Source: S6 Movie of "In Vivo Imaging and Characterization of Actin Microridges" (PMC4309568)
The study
The authors image microridges, actin-containing ridges that form labyrinth-like patterns on the surface of superficial epithelial cells, in living zebrafish larvae, and test what controls their structure and dynamics.

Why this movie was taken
It is a photoconversion experiment on actin in microridges. Actin tagged with mEos is transiently expressed in epithelial cells (krt4 promoter) of a 3-day-old larva; no drug treatment is mentioned. mEos emits green until 405 nm light irreversibly converts it to red emission. A small region of one cell (the caption says it is marked by a red circle) was exposed to the 405 nm laser for 2 s. Left panel: unconverted actin-mEos, in grey; middle: photoconverted actin-mEos, in grey; right: overlay, unconverted green and converted red. Laser scanning confocal; the matching figure shows single planes. Images were taken before and after conversion, every 21 s for 9 min 42 s; the last frame has a printed clock (00:09:42.764), the first has none. No scale bar is visible in the two frames checked.

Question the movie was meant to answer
How does the actin marked in a small region of a microridge behave over the minutes after photoconversion?

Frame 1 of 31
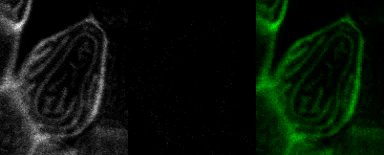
A superficial epithelial (periderm) cell in the larval skin has folded its apical surface into microridges, low membrane ridges supported by actin. Long ridges run concentrically, following the cell outline, while the centre holds shorter, fainter pieces; part of that faintness may be a curved surface leaving the single confocal plane. Actin-mEos is also strong along the cell border, probably where cortical and junctional actin meet a peripheral ridge. Neighbouring cells express it at different levels, as expected from transient expression.

From other work, microridges contain branched, Arp2/3-dependent actin networks and are thought to help retain mucus on the skin. A ridge can keep its shape while its filaments turn over, so its outline alone cannot reveal how long the actin stays. Photoconversion separates the two: a 2 s pulse will mark the actin present in one small region. Loss of the mark while the ridge persists would suggest subunit exchange, spreading along the ridge would suggest movement or local reincorporation, and retention would suggest stable filaments.

The cell is now in its unmarked state: its ridge pattern is assembled, and the converted channel holds only scattered noise, so essentially no actin is converted yet. One frame cannot show whether the ridges are moving.

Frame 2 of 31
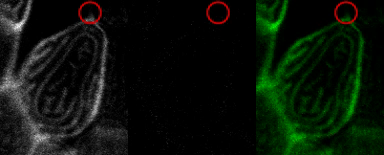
The cell's actin has not visibly changed and is still unconverted: the converted channel shows no mark at the newly outlined target. Even the speckle noise matches the previous frame, so this is most likely the same exposure with the circle added, and the unchanged ridges are not evidence that they are stable.

The circle does show which actin will be tested. It covers the cell's pointed apex, where the border narrows to a small actin-rich tip, probably a junction with neighbours that express little or no actin-mEos. Much of the circle lies beyond this cell's labelled outline, so the pulse should mainly mark actin in that tip and the adjoining border. The long inner ridges curve past just below it. The marked pool may therefore include cortical and junctional actin as well as peripheral ridge actin, and its later loss or spread could reflect turnover in either.

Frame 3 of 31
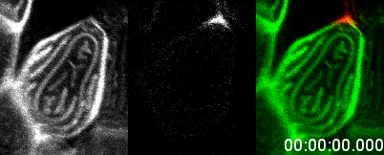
The laser pulse has marked actin at the cell's apex: a compact wedge of converted actin-mEos now fills the corner and tapers a short way down both borders. Unconverted actin there is weak relative to the rest of the cell, which brightened about two and a half-fold while the tip gained only about a third, as conversion predicts. The mark's concentration suggests that much of this actin is held in filaments, since free monomers would spread quickly. The slight extension past the target could be stray light or early diffusion.

The ridges keep the same layout. Their brightening extends to neighbouring cells, so it is probably a change in imaging settings rather than actin assembly, and it makes more of the central pieces visible. Faint converted speckle traces this cell more strongly than an equally bright stretch of the lower neighbour, so bleed-through explains part of it and some freed subunits may already be spreading.

The neighbour above the apex, which shows almost no unconverted actin, was hit too. Converted signal leads outward from the apex along its border with no unconverted counterpart, so the marked pool spans more than one cell.

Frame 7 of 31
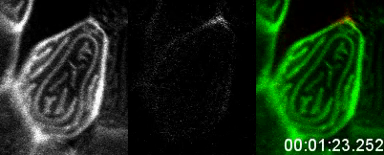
The cell is losing its marked actin from the apex within about a minute and a half, while the structure holding it stays in place. The converted wedge keeps about 60% of its brightness at 42 s and 40% at 1:23, a half-time near one minute. Unconverted actin refills the tip over the same time, gaining signal while the rest of the cell fades. Together these favour exchange: marked subunits probably leave the filaments as unmarked actin assembles there. Bleaching of converted mEos can account for little of the loss, because the converted signal summed over the whole field falls by only about 8%.

The mark is being redistributed. Converted signal rises along the borders and across the rest of the cell, where it begins to trace the inner ridges, although unconverted actin there is dimming. Bleed-through would dim with it, and the lower neighbour shows no rise. Released subunits therefore probably diffuse through the cell and reincorporate in distant actin. The nearly unlabelled neighbour above the apex also gains a faint converted haze, fitting marked actin spreading within that cell. No compact mark travels along a ridge.

The long ridges keep their layout, while a few short central pieces change shape or connection slightly, through remodelling or a small focus shift.

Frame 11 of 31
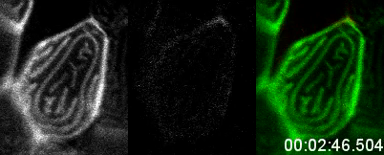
The cell keeps losing marked actin from the apex, but each step is smaller than in the first minute. By 2 min 46 s the wedge holds about a quarter of its starting brightness, at the tip and along the start of the left-descending border. The slowing does not require two filament pools: one population exchanging with a half-time near a minute, and settling toward the level of marked actin now circulating in the cell, gives nearly the same course. A smaller longer-lived fraction remains possible.

Converted signal in the rest of the cell stays near the level reached by about 2 min while unconverted actin dims, and it traces the inner ridges more clearly. This supports reincorporation of released subunits over bleed-through. It is stronger along the left-descending border and left flank than along the right border. Part of that bias probably lies in the neighbour above, because on this shared border the converted signal sits slightly outward of the unconverted peak and a faint converted haze fills the neighbour.

The long ridges hold their layout as the mark fades, and the Y-shaped and rod-like central pieces remain recognisable. Their small changes do not exceed frame-to-frame flicker. At this corner, then, actin structure outlasts most of its marked subunits.

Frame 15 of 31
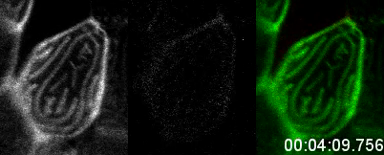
The cell's marked pool at the apex keeps shrinking gradually over these 83 s. By 4 min 10 s the tip holds about 15% of its starting brightness, still roughly twice the adjoining border descending to its left, where converted signal forms a thin continuous trace. Over the same interval converted signal in the rest of the cell holds steady while unconverted actin dims, and its match to the inner ridges strengthens. This fits marked subunits mixing into the cell's wider actin pool and reassembling in ridges far from the pulse, though single frames are too noisy to follow their path. A faint converted line still leads outward from the apex, so some marked actin probably remains along a neighbour's border.

The tip and long ridges persist. The central Y keeps its three arms, while the small cluster above it shifts between irregular and A-like shapes, through local remodelling or focus change. These inner pieces were never pulsed, so the marked actin appearing in the inner ridges suggests that they too take up subunits within minutes, although the rate at which they lose them is not measured.

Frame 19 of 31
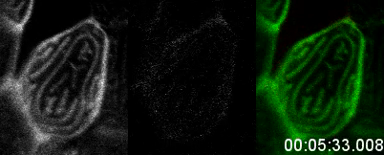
The cell's marked actin has almost stopped changing. Between 4 min 10 s and 5 min 33 s the apex keeps roughly an eighth of its starting converted signal, rising and falling with the noise, and the border descending to its left stays fainter. The gradual loss has therefore nearly levelled off, as expected once most marked subunits have exchanged and mixed into the actin pool. A small long-lived fraction at the junction, or marked actin in the neighbour above, could add to what remains. That neighbour's borders still carry converted signal, displaced toward its own side, so they cannot all be bleed-through.

The ridge pattern persists around this turnover, with the long concentric ridges keeping their course. In the unpulsed centre, the stem of the Y becomes fainter while its upper-left arm stays sharp. That could be local actin loss, but slight surface tilt or focus drift is equally plausible. The unconverted signal dims by about 14%, in neighbours as well as in this cell, continuing a steady decline since the pulse. This is most simply imaging bleaching, so it is not evidence of actin disassembly.

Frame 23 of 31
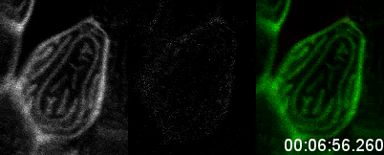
The cell's apical mark declines a little further, from roughly an eighth to about a twelfth of its starting brightness by 6 min 56 s. The tip loses about a third of its signal while converted actin elsewhere in the cell loses about an eighth and unconverted actin about 15%. Slow exchange of the last marked subunits could add to bleaching here, although the tip is now dim enough for flicker to exaggerate the difference. There is no renewed gathering at the tip and no mark moving along a ridge. The rest of the cell still carries faint converted signal along its ridges, as expected if marked subunits have mixed into its actin.

The long ridges keep their course and spacing. The right border dims at about the pace of the rest of the cell and keeps its width, so bleaching explains it better than thinning of the border actin. The stem of the central Y remains detectable but as faint as it became by 5 min 33 s, so that dimming has not reversed. The cluster above it looks more triangular again, a reversible change that could be either local rearrangement or focus.

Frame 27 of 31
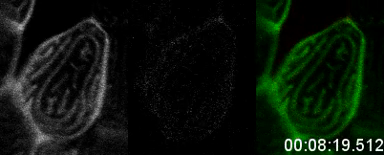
The cell still keeps a small remnant of marked actin at its apex at 8 min 19 s, with no clear further loss: the tip flickers around a tenth of its starting brightness while unconverted actin continues to dim. In the overlay the tip stays shifted toward converted actin, while the right border, brighter in unconverted actin, does so far less. Bleed-through should follow unconverted brightness, so it cannot readily explain the tip's remnant. A minor long-lived filament fraction, probably junctional or cortical, or marked subunits reincorporating locally, fits better. Some of it could also lie in the border of the neighbour above, which holds converted actin but almost no unconverted actin and would bias the balance in the same direction.

The long ridges hold their course, and the right-flank ridges keep their separation from the border. In the centre, the triangle above the Y becomes uneven, with its left corner brighter than its right, and the Y's stem weakens and looks separated from its fork by the last frames. The stem loses signal faster than the field as a whole, so local actin loss is possible, but low signal and focus leave that uncertain.

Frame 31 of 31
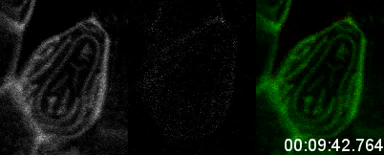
The cell ends the movie with a small marked-actin remnant at its apex, about a tenth of the starting brightness, which flickers without clear further loss. In the overlay, the tip and the start of the left-descending border still lean toward converted actin, supporting a minor long-lived or locally recycled fraction, possibly in a neighbour's border.

The unpulsed long ridges keep their course. In the centre, the triangle above the Y fills with unconverted actin, peaking at 9 min 1 s and falling back by 9 min 43 s, and the head of the T-shaped piece lower in the cell becomes compact and about a fifth brighter. Both gain signal while the field as a whole dims, so bleaching cannot produce them; local actin accumulation is likely, although a change in height could contribute. The Y's stem stays faint.

Overall, actin at this corner loses most of its mark within minutes while the structure persists, probably through subunit exchange; no mark travels along a ridge. Much of the lost mark reappears faintly along borders and inner ridges, as expected if subunits diffuse and reincorporate. The pulse fell mainly on border actin, so the loss rate measured here need not apply to the inner ridges.

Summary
Periderm cells fold their apical surface into microridges supported by actin. From other work, microridges keep their form while constantly replacing their actin scaffold [PMC7535935]. Here, one larval skin cell carried long concentric ridges around shorter central pieces, with strong actin along its border. The pulse marked a compact wedge of actin at the cell's apex (0:00), mainly in the border and partly in the nearly unlabelled neighbour above. The mark fell to about 60% by 42 s, 40% by 1:23, a quarter by 2:46 and 15% by 4:10, a half-time near one minute, while unconverted actin refilled the tip. Converted signal summed over the field fell only about 8% by 1:23, because it rose across the rest of the cell and began to trace the inner ridges. From 4:10 to 9:43 the tip settled near a tenth of its starting brightness. Unconverted signal faded about threefold in all cells from 0:00 on, most simply by bleaching. The long ridges kept their course throughout, while some central pieces changed.

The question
Largely answered for this corner. Marked actin appeared at the apex in frame 3, lost most of its signal by frame 7, and held 15% by frame 15, while the tip persisted. No compact mark travelled along a ridge. Loss at the tip, refilling with unconverted actin and the rise elsewhere together favour subunit exchange within minutes, with diffusion and reincorporation, over a stable filament block or bleaching alone. A companion movie with a larger target supports this: converted signal was first diffuse outside the target, then outlined ridges there, and did not rise in most of the neighbouring area. Limits: the pulse fell mostly on border actin, a neighbour was also marked, late signal is weak, and one cell gives no reliable rate for inner ridges.

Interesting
1. Converted signal increasingly traces the unpulsed inner ridges while their unconverted signal fades. Ridges far from the pulse probably take up released subunits within minutes. Fairly sure of the spread, moderately of assembly into filaments. Test: pulse inner ridges and summed frames, with and without an actin-stabilising drug.

2. A trace at the apex outlasts the main loss, and converted signal favours the left-descending border. The neighbour above probably holds part of both, since converted signal lies slightly on its side of that border; slower junctional filaments are an alternative. Moderate confidence in the neighbour's share. Test: actin-mEos in isolated cells with a junction marker.

3. Late in the movie the triangle above the Y fills transiently and the head of the T-shaped piece brightens while the field dims. Short central pieces may gather actin locally when long ridges do not. Low to moderate confidence, because height changes could contribute. Test: z-stacks with a membrane marker, with and without Arp2/3 inhibition.

